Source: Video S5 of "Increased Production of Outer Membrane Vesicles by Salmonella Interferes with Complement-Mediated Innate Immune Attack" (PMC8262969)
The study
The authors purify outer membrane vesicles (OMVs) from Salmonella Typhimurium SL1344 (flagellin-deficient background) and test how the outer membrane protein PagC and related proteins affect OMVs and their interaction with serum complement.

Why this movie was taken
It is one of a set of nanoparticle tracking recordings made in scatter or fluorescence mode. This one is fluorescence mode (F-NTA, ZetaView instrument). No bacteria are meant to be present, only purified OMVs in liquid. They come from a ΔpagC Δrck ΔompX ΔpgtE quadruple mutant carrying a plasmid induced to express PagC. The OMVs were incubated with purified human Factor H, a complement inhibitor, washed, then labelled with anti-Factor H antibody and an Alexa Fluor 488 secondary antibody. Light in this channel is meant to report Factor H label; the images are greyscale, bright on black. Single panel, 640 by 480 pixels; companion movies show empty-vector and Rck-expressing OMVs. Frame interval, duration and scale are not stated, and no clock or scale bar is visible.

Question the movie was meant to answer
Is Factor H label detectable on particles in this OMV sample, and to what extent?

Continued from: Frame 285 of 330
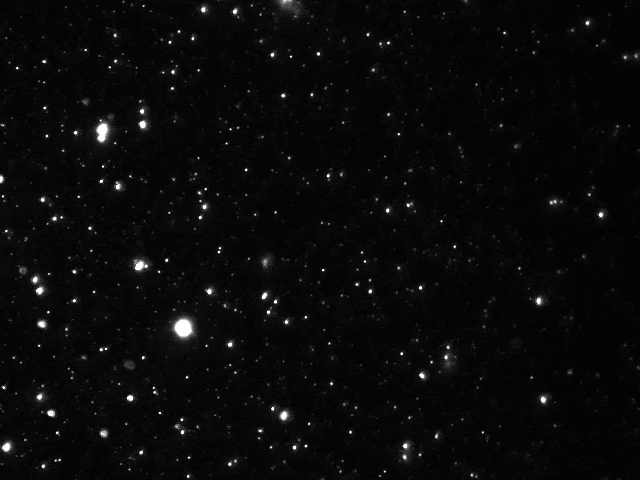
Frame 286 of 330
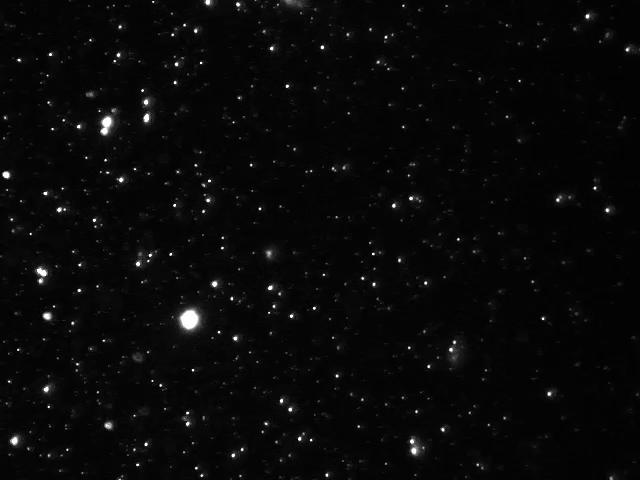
The Factor H–labelled particles step forward together in a single interval, as at frame 256, most likely because recording paused halfway through the 30-frame block rather than because the flow surged. The step carries roughly 20–25 ordinary frames' worth of both drift and random scatter. Lower particles again go farther sideways, and the faint dashes return without a new region, which fits a restart or encoding artefact.

Across the gap, the mottled bright cluster above the largest source returns to several separate points beside a faint blur, much as it looked before its flash at frame 285. It therefore did not visibly break apart; a passing orientation, or particles overlapping in depth, explains the flash, and loss of Factor H need not be involved. Two bright particles in the lower part of the field also dim, while the lower member of a pair near the bottom brightens, again opposing a general loss of label.

The upper-left pair keeps its spacing through the step, which strengthens the case for attachment, and the patch right of centre travels with its compact points, as one aggregate would. PagC dependence remains untested.

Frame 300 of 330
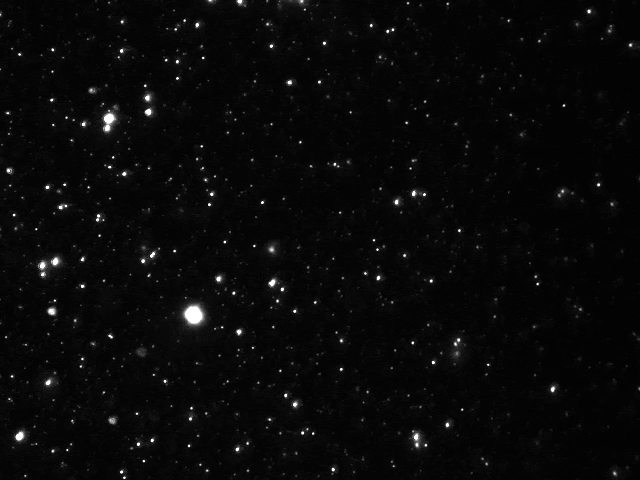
The Factor H–labelled particles keep creeping together at a steady pace with no new surge, and most hold their label, so the frames show no net binding or release.

Near the left edge, one of three clustered bright particles gradually pulls ahead of the other two along the drift, then dims slightly at the end. This favours chance overlap, or a weakly held particle released from a clump and entering a faster layer. The two left behind remain close, and the lower one flares at frames 288, 292 and 297–299, dimming in between. Another particle at the edge alternates between saturated and mottled several times while following the drift. Repeated reversals fit tumbling aggregates, possibly with leaked laser scatter, rather than Factor H exchange.

The upper-left pair still stays together, which further supports attachment. The patch right of centre fades while its compact points persist, so they may be separate particles after all. PagC dependence remains untested.

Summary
Salmonella sheds OMVs, closed spheres of outer membrane that carry surface proteins into serum. Factor H bound to such a surface could restrain the alternative complement pathway, in which Factor H helps factor I cleave C3b and hastens decay of the C3 convertase. Here, antibody label is meant to report Factor H that stayed on PagC-bearing OMVs after washing.

The notes cover frames 61–300. Eight regions, replaced abruptly every 30 frames (91, 121, 151, 181, 211, 241 and 271), all held many dim particles and fewer bright ones. Within each region most particles kept their signal and drifted together, farther sideways lower in the field, consistent with sheared flow. Every region also shows one step after its fifteenth frame (75–76, 105–106 and so on to 285–286). These steps carry roughly 20–25 frames' worth of both drift and Brownian scatter, so they are pauses between recording bursts, not surges of flow. Some bright particles flashed on and off while staying on their drift paths (67–90, 151–180, 231–240, 244–246, 259–267), and others moved against the drift (61–75, 181–196, 241–255, 271–285). Tumbling, depth changes and layered flow explain these better than Factor H exchange. No change could be assigned to binding or release.

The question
Partly answered. Label is detectable: frames 61, 136, 211, 256 and 300, from five different regions, all show numerous signal-positive particles. A typical frame holds about 810 detectable points, and counts hardly fall within a region.

The companion recordings support a PagC contribution. The empty-vector fluorescence movie shows about 140 points per frame, roughly a sixth as many, and the Rck movie about 690. Scatter movies show more particles with PagC (about 1,250) than with empty vector (about 750), as expected if PagC raises OMV output, as it does in other work on the same mutant background [PMC11322160]. Particle number alone therefore explains only part of the gap: fluorescent points relative to scatter points come to about two-thirds for PagC, somewhat under one-fifth for empty vector, and about two-thirds for Rck. These are separate recordings with visibly different background levels and unstated dilution and gain, so the ratios are not labelled fractions.

Factor H per vesicle stays unread because of saturation, flicker, focus and uneven illumination. Nor do the movies show that every particle is an OMV, or that the signal is Factor H rather than antibody aggregates or leaked scatter. Recordings matched for particle number and settings, with Factor H or primary antibody omitted, would settle this.

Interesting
1. Bright particles with lobed or changing outlines (136–150, 199–209) may be clustered OMVs, perhaps joined by bivalent antibodies or by Factor H. Clustering is moderately likely; its cause is unknown. Test by electron microscopy with immunogold, and by recording before and after each labelling step or with Fab fragments.

2. One particle saturated at 160, 166, 169, 174, 176 and 179 and showed two or more touching points when dim, which suggests a tumbling cluster. Strong flicker also occurs in the scatter recordings, so it is not peculiar to Factor H label; leaked scatter may add to it. The flicker is clear; its cause is uncertain. The sparse empty-vector fluorescence movie argues against leaked scatter producing most points, if its settings were the same. Test with unlabelled OMVs, OMVs without Factor H, and secondary antibody alone under the same filter.

3. Several bright particles moved against the drift at a similar speed (271–285). In other regions such outliers went other ways, and at 211–240 two went opposite ways in one region, so settling alone does not explain them; layered flow is likelier, and a charge difference is possible if a field was on. Confidence in any one cause is low. Test with inert beads, with the field on and off, and by density-gradient separation, asking whether Factor H loading changes OMV density or surface charge.

